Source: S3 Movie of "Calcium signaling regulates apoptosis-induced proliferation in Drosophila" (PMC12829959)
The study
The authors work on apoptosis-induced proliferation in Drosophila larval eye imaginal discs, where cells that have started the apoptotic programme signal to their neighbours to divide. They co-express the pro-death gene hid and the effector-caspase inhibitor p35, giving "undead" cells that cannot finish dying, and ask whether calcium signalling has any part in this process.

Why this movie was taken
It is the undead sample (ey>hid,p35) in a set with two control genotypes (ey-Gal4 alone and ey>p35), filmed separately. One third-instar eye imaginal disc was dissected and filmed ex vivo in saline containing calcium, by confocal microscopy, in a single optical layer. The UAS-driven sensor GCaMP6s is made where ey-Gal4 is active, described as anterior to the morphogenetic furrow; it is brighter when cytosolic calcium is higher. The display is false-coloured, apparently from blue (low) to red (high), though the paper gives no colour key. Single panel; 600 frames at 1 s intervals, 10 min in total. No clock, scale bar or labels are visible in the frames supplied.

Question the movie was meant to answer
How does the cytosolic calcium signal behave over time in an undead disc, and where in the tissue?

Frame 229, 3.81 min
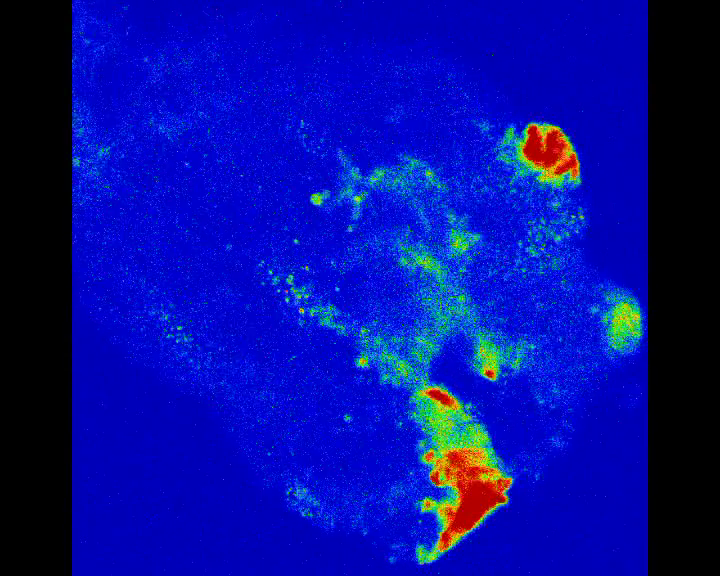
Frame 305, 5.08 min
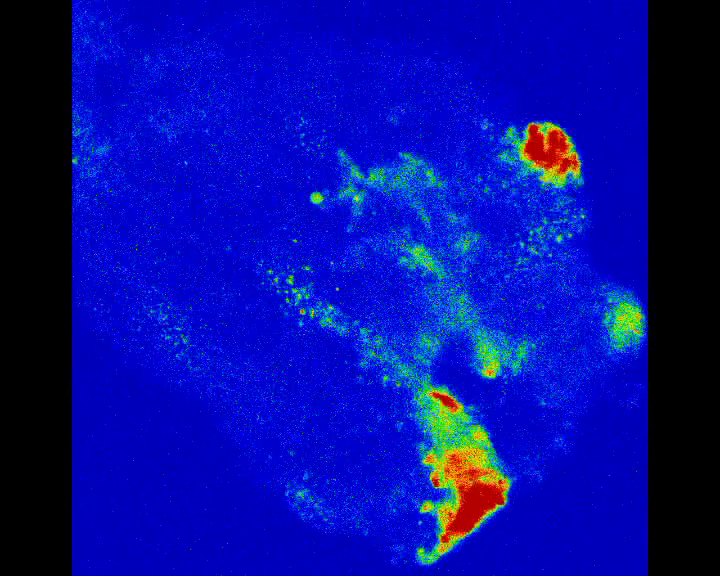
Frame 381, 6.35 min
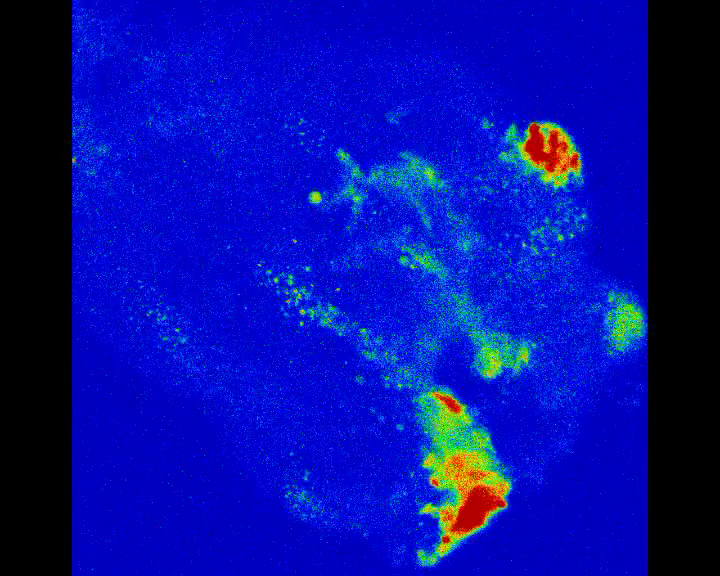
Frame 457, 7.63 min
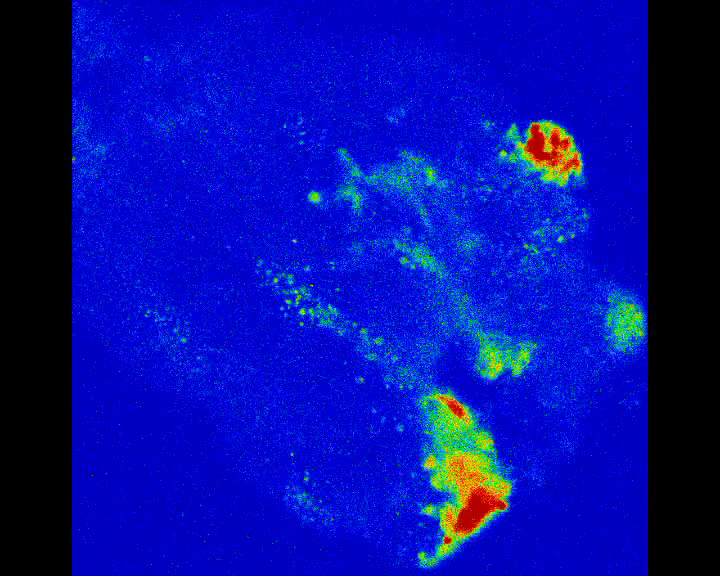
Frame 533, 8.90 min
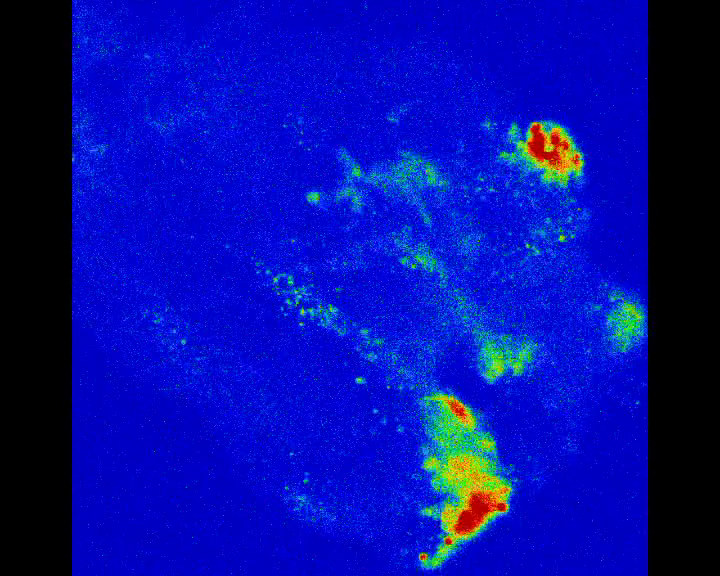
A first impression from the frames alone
A small group of cells fires about once a minute, acting as a local calcium pacemaker. The notes record rises at one site at about 2.7, 3.7, 4.8-5.1, 6.0, 6.7 and 7.85 min, then a stronger one at 9.2 min in partly overlapping cells. The intervals (roughly 0.7-1.4 min) look less scattered than unrelated events would, and one event is double and longer. Established: release, refilling and refractoriness of ER stores can make single epithelial cells oscillate. Inference: a few undead cells may sit in an oscillating range while their neighbours stay silent, and the last event may mean that a neighbour is recruited. The haze over this strand was thinning, so earlier firing may have been hidden.

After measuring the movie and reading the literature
One spot fires repeatedly, but without a tight rhythm
In tissue full of cells that have started to die but cannot finish, one roughly cell-sized spot flashes with calcium five times in ten minutes at uneven intervals, and two of the seven flashes that made it look like a once-a-minute pacemaker come from different neighbouring spots.

What could not be tested comes first: one disc, one focus and four intervals, with no membrane marker, so neither the cell number nor the mechanism can be read from this movie.

In this undead eye disc, one small spot on the strand does flash repeatedly. After registration, the spot at (418, 250) shows five clear calcium rises, at 164, 296-306 (double), 363, 406 and 471 s, each 18-31 times the noise and 6-22 s long. Their maps fall on the same patch (correlation 0.73-0.95), and it is the only spot in its strand box with five or more events at three detection thresholds. A negative-going control finds no such repeater there.

Two of the seven listed events lie elsewhere. The 3.7-min rise is on an adjacent sliver, and the strong last one is about 18 px away while the original spot barely changes (2.7 units against 73). The last patch probably also fired at frame 33. It is therefore not simply a recruited follower, although both rise together at 471 s and a neighbouring lobe joins at 164 s.

With events assigned to their own patch, the intervals are 134, 65, 43 and 66 s, no more even than random firing (P 0.14-0.38). The regular-looking pooled list (P 0.001) depends on merging three places; counting every clear event gives P 0.10-0.27. A power test sets the limit: a tight clock (true CV 0.2) would give this scatter in under 0.1% of runs, but a loose one (CV 0.4) in 16%, and I would detect that loose one only 44% of the time. Three middle intervals of 43-66 s favour a loose rhythm or an episode; I cannot exclude either.

The other undead disc has a weaker example: four of five events share a focus, irregularly timed. The ey-Gal4, ey>p35, TrpA1 and RyR movies have at most two events per site at the standard threshold, but three of those four have a site with three or more at a looser one, so repetition is not proven specific to undead tissue.

The simplest reading is a locally excitable spot that spikes at random. Random spiking of single cells (PMC2917103), local spikes in discs (PMC5317010) and 'initiator' cells among quieter ones (PMC8601605) are all known. The source paper calls the flashes irregular and without obvious spatial pattern, and plots one trace per disc. The residue is modest: one fixed spot fired five times. A pacemaker is not shown.

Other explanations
1. Loose local oscillator (true CV 0.3-0.5). For: intervals of 65, 43, 66 s; sample CV of 0.51 or more arises in 3% (CV 0.3) to 35% (CV 0.5) of runs. Against: gaps of about 130 s within and at the end; no positive evidence for regularity. About 15%.
2. Tight once-a-minute pacemaker that recruits its neighbour. For: at 471 s the neighbour also rises (half-rise 465 at the focus, 467-469 in the neighbour; peaks within 1 s). Against: true CV 0.2 gives the observed scatter in under 0.1% of runs; the neighbour flashes at 556 without the focus and probably fired at 33, before the first clear flash of the focus. About 3%.
3. Oscillatory episode only (about frames 297-471). For: clustered intervals and a rising shoulder before 471. Against: window chosen after the fact; not testable on three intervals. About 7%.
4. A cluster that keeps time collectively while neighbours alternate. For: pooled CV 0.22, P 0.001. Against: needs selected events; all supra-threshold events give P 0.10-0.27. About 4%.
5. Drift, focus or display artefact. Against: survives registration, compact, returns to baseline. The negative-going control finds false events in this movie (52 against 173 in the whole frame; in the strand box 4 against 24, on 2 sites of 2), but none that repeats 5 times in the strand box at any threshold. About 1%.

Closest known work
Nearest: PMC5317010 (opened, passages): local calcium spikes in groups of neighbouring cells, waves and oscillations in Drosophila imaginal discs, with inter-spike-interval analysis. Same: local spikes in disc epithelium. Differs: the interval analysis is of fly-extract-driven oscillations in wing discs; no undead cells. What is left as new is only that one fixed focus in an undead eye disc fires five times irregularly.
PMC8601605 (opened, passages): model of 'initiator' cells above an oscillation threshold among 'standby' cells in the wing disc; already states the reader's idea.
PMC2917103 (opened, passages): calcium spike sequences are random, interval SD proportional to mean (slope 1 for spontaneous spiking in astrocytes). Differs: simulation and cultured cells.
PMC9450890 (opened, passages): single-cell oscillations in adult fly gut cells.
PMC5451214 (not opened; abstract opening): TRPA1/RyR calcium in fly gut stem cells under oxidative stress.
A search on calcium and undead cells returned only the source paper on that topic.

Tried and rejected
Pooled regularity (P 0.001): merges three footprints and omits other supra-threshold events. Haze hiding earlier firing: rejected for frames 20-155, open for frames 1-20. Recruitment of the last event: the focus does not flash then. Three other five-event sites in this movie, (550,130), (562,178) and (577,166), lie in the bright upper-right mass where false detections are expected; not relied on. My earlier wording that several hot foci exist was narrowed after the footprint check in S4 (4 of 5 events agree) and the looser-threshold repeats in controls. Folder other5 was present but not opened by me and not used.

